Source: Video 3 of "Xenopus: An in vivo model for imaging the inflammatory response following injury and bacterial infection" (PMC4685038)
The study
The authors film myeloid cells (granulocytes and macrophages) in living, anaesthetised Xenopus laevis tadpoles (stage 46-50), using transgenic lines with fluorescent myeloid cells, and examine their shape and movement in intact tissue and after sterile or infected wounds.

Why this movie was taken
It is part of the basic description of myeloid cell types in the larva, and goes with a figure panel on granulocyte-like cells. It shows the ventral fin in transmitted light only, as a single grey panel; no fluorescent marker is shown. The caption mentions no wound or treatment and does not state the larva's genotype. The paper does not identify the branched structures in the field. The frame interval and total duration are not stated for this movie (the general methods give 2 min between time points for the time-lapses, which may not apply here). A white scale bar is drawn, but its length is not given. No clock is printed.

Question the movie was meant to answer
What shape do granulocyte-like cells have as they move through the fin tissue, and where on the cell do projections form relative to its path?

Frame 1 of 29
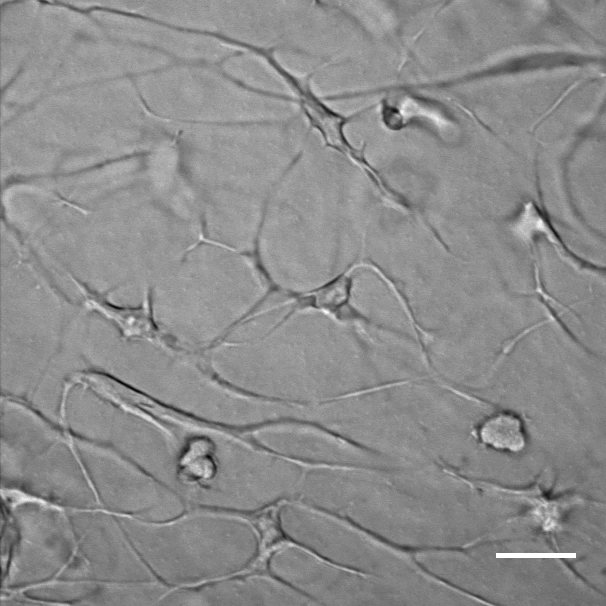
The larval ventral fin is a thin double sheet of epidermis enclosing a clear, matrix-rich core, and myeloid cells crawl through that core. The branched cells whose long, fine processes span the field are probably fin mesenchymal cells, though some of the thinner strands could be nerve fibres or other processes; nothing here labels them. Among them sit a few compact cells without long branches, the best candidates for granulocytes. Two in the lower half of the field are rounded, with a coarse, refractile texture that would fit granule-filled cytoplasm. One of these is pinched into lobes, while the other has a slightly ruffled margin. A third candidate, beside the upper spindle-shaped cell, is drawn out into a smooth, curved body with a dark, round knob at one end.

In other systems, granulocytes crawl by pushing out actin-driven protrusions at the front while myosin contracts the rear, so an elongated shape often marks a moving cell and a round one a paused cell. A single frame cannot show which cells are moving, or whether that knob is a front, a trailing tail or a separate body. The movie tests this by relating each projection to the cell's path, with no wound reported to direct it.

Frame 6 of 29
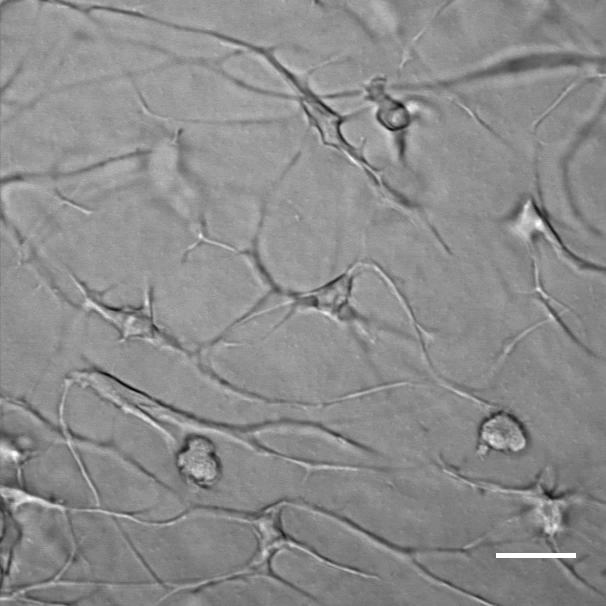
The compact cell beside the upper spindle-shaped cell is actively remodelling, and the knob now looks like part of its body rather than a separate object. The cell pushes out a ruffled protrusion from the knob's far side, across a thin strand, and a tapered projection from its underside, while the curved body opposite shortens to a stub. The knob hardly moves but widens by at least a third as the curved body shortens, so cytoplasm is probably being squeezed out of that body into the knob and its new protrusions, driven by contraction of the old body and actin assembly at the tips. The blurred body may also be moving in depth, so some of its shortening could be a change of focus. With two projections and little net displacement, neither can yet be called the front.

Both rounded granular cells stay put but reshape their margins: one loses its pinched outline, and the other extends a small knob. A bright body appears at the field's edge and puts out fine processes, possibly another motile cell arriving. The branched cells largely hold their positions, consistent with a resident stroma.

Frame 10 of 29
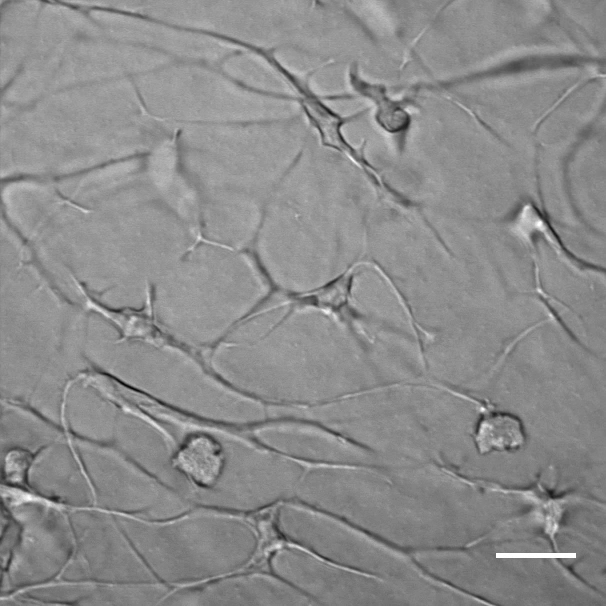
The compact cell near the upper spindle-shaped cell keeps shifting its protrusions: one of its two projections is winning, but a third is starting. The protrusion beyond the knob lengthens well past the thin strand and bends at its tip, while the tapered projection on the underside shortens and fades. That fits actin assembly concentrating at one protrusion as the other withdraws, although the fading could partly be loss of focus. By the latest frame a faint new projection rises from the side of the knob where the curved body used to lie, so the cell has not settled on one front. The knob stays broad and barely shifts, so it probably still holds much of the cell.

The two rounded granular cells remain in place. One broadens and pushes out a small point. The other becomes angular, absorbing its knob into a wider edge, and on the opposite side it sends fine protrusions toward the tip of a branched cell's process, where a small bright bulge then appears; this could be the first sign of a new front. At the field's edge, the bright body resolves into a rounded, granular cell with a short, tapered point aimed into the field, supporting a third motile myeloid cell that moved into focus or rounded up.

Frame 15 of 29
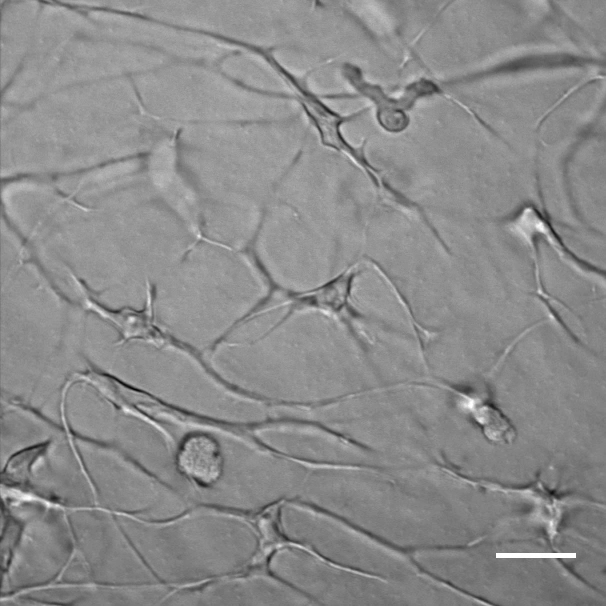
The rounded granular cell touching the tip of a branched cell's process has begun to move, squeezing its contents through a narrow waist. The small bright bulge at the contact swells as the body behind it shrinks, and by the latest frame the cell is slender with its leading end blurred. This suggests pressure-driven flow into a bleb-like front, with the rear contracting; the blur suggests the front is leaving the focal plane, so some of the apparent shrinkage is movement in depth. The knob the cell made earlier on its other side did not become the front. The process may offer a foothold, but contact alone cannot show guidance.

The upper compact cell's underside projection is gone, and the newest projection has grown into a second full arm, so the cell now carries two arms spread a little more than a right angle apart. The first persists with a blunter tip, the second darkens and thickens at its end, and the knob stays put at their junction, so polarity remains contested.

The edge cell extends a long, thin arm that reaches the curved process ahead of it, then draws it partly back as its body changes from round to pointed, as though probing before it commits. The other granular cell smooths into an oval without moving, probably paused.

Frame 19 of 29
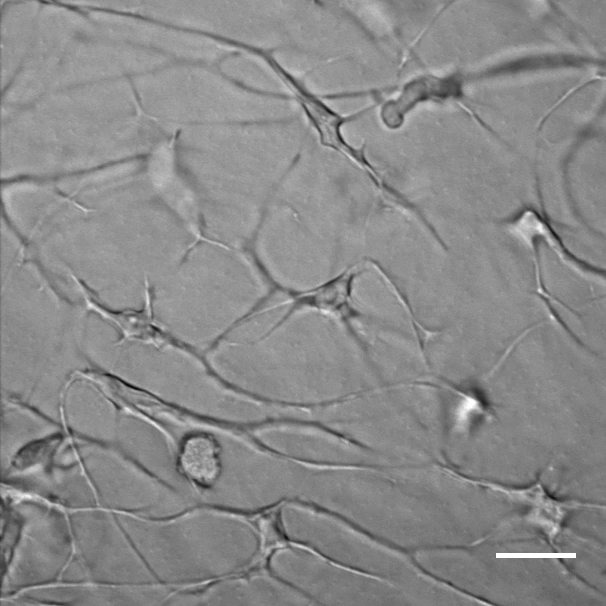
The upper compact cell has settled the contest between its two arms. The arm pointing away from the dark spindle-shaped cell thins, shortens and is nearly gone by the latest frame, while the arm pointing toward that cell lengthens and thickens behind a broad, ruffled tip. The knob stays almost in place but loses about a third of its width and its inner ring, so cytoplasm is probably being squeezed out of it toward the new front by rear contraction. This weakens my suggestion that the knob holds the bulk of the cell; it now looks more like a rear still attached to the matrix, resembling the uropod of other leukocytes, which neutrophils retract by RhoA-driven myosin contraction [PMC3808352].

The cell at the tip of the branched process empties its sharp, granular rear toward the bright spot at the process, and from that spot a blurred arm grows out on the same side of the process. The loss of the rear therefore reflects transfer of the cell's contents into a deeper or shallower plane, not only shrinkage. The edge cell now advances into the field, reaches the curved process again and slides a blurred leading lobe past it. The oval granular cell only roughens its margin, and the branched stroma holds still, so these shifts belong to the motile cells themselves.

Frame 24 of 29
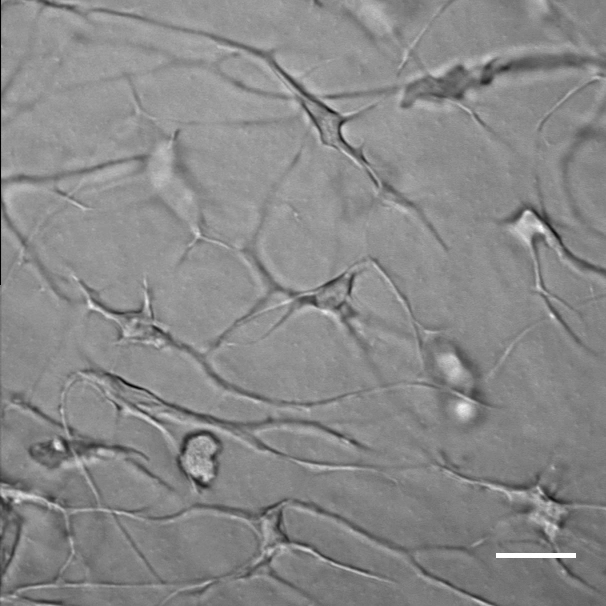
The upper compact cell now completes a step: it releases its rear and moves bodily toward the dark spindle-shaped cell. The knob shrinks, flattens and is drawn into the body, while the opposite end forks and then spreads irregular projections over the spindle cell's tapering end. The front advances farther than the rear, so the cell lengthens as it moves. This is the displacement needed to call that end the front, and the knob's retraction supports a uropod-like rear, probably freed by myosin contraction and loss of adhesion.

The edge cell threads past the curved process in the same pattern. A thin, forked extension crosses first, then the broad rear narrows and the body stretches into a slender shape with a long leading tip. Both cells therefore carry their main projections ahead of their path.

The blurred cell at the branched process first pulls back the arm it had extended, then abruptly gains a second lobe on the process's other side. That lobe fills as the first one shrinks, so the cell is probably passing its contents above or below the process and the new lobe leads, although defocus hides the connection. The oval granular cell deepens a notch in one side without travelling, so shape change alone does not mean migration.

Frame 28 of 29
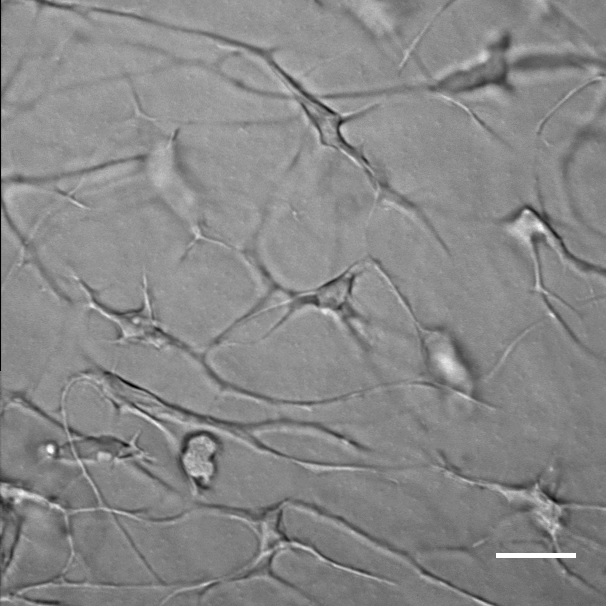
The upper compact cell's front stalls over the dark spindle-shaped cell while its rear catches up, so the cell shortens by about a third. A thin side projection already rises from the front while the blunt rear is still extended; the rear then withdraws to a taper, and the front broadens into two short arms to either side, the longer one knobbed. Protrusion is thus redirected sideways before the rear has fully followed. The spindle cell may be blocking or redirecting the path, as though the cell were testing routes around it, but overlap in projection cannot show that they touch.

The edge cell keeps passing the curved process, now mainly by drawing in its rear: the broad trailing part narrows back to a small, bright, round body that itself hardly moves, while the front sprouts several fine, branched projections and advances little. This again places the elaborate protrusions ahead and a simple, contracting rear behind.

The blurred cell completes its crossing of the branched process. The lobe on the side where it started fades almost completely as the far lobe enlarges into a single elongated body, so the cell's contents have moved across, although they remain out of focus. The oval granular cell remains notched and in place.

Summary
The ventral fin is a thin double epidermal sheet around a matrix-rich core, where branched, probably mesenchymal cells form a nearly fixed scaffold and compact, granulocyte-like cells reshape and crawl. Times are frame numbers; the interval is unknown, and the 29 frames hold only 19 distinct images, so pace cannot be read. The upper compact cell remodels around a stationary knob that first swells (1-10), carries two diverging arms (15), withdraws one (19), then moves bodily toward the dark spindle cell as the knob retracts (24); its front stalls and splits there while the rear catches up (25-28). The edge cell, rounded at 10, probes the curved process with a thin arm (13), becomes slender as it passes (24) and draws in its rear (28). A third cell, rounded until about 10, squeezes out through a narrow waist at a branched process's tip, retracts an arm on its starting side (21), and transfers its body to the far side (22-28). The oval granular cell reshapes without travelling. Actin-driven protrusion and myosin-driven rear contraction probably power these movements, but neither is visible.

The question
The movie answers this partly. Granulocyte-like cells have no single shape: they are rounded and granular when stationary, and elongated and irregular when travelling. In the two cells seen clearly, the main projections lie ahead of the path and the rear is simpler, a knob, taper or rounded remnant (frames 22-28). Projections are not exclusively frontal, because arms off the eventual path grow and are withdrawn before displacement (upper cell, 12-19; third cell, 16-21). The third cell's leading lobe also lies ahead, but is too blurred to show fine projections. No marker confirms identity. In the companion mpeg1:GFP movies, a labelled macrophage-like cell also has a ruffled, branched front and a round knob at its rear, so this layout alone does not identify granulocytes; rounded cells there lack the label.

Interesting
Two cells grow a protrusion off their eventual path and withdraw it before moving. The upper cell's winning arm rises from the side where its curved body first lay. Competing fronts may let a cell choose direction without a wound signal; in collagen, neutrophil-like cells make more and larger pseudopods when they turn [PMC5614560]. I am confident of the sequence, not the cause. An actin or PI3K-activity reporter could show when one arm wins, and myosin inhibition whether contraction helps.

Travelling cells repeatedly meet stromal processes: one front splits at the spindle cell, and two cells pass processes. The stroma could be obstacle or foothold. Confidence is low, since overlap in projection is not contact. Two-colour volumetric imaging, then laser removal of a process, would test it.

The edge cell and the third cell both change from rounded and granular to elongated and travelling, while the oval cell stays compact. Round and slender forms may be states of one cell type. Confidence is moderate for those two cells, low for the others. Long tracking with granulocyte and macrophage reporters would distinguish states from types.

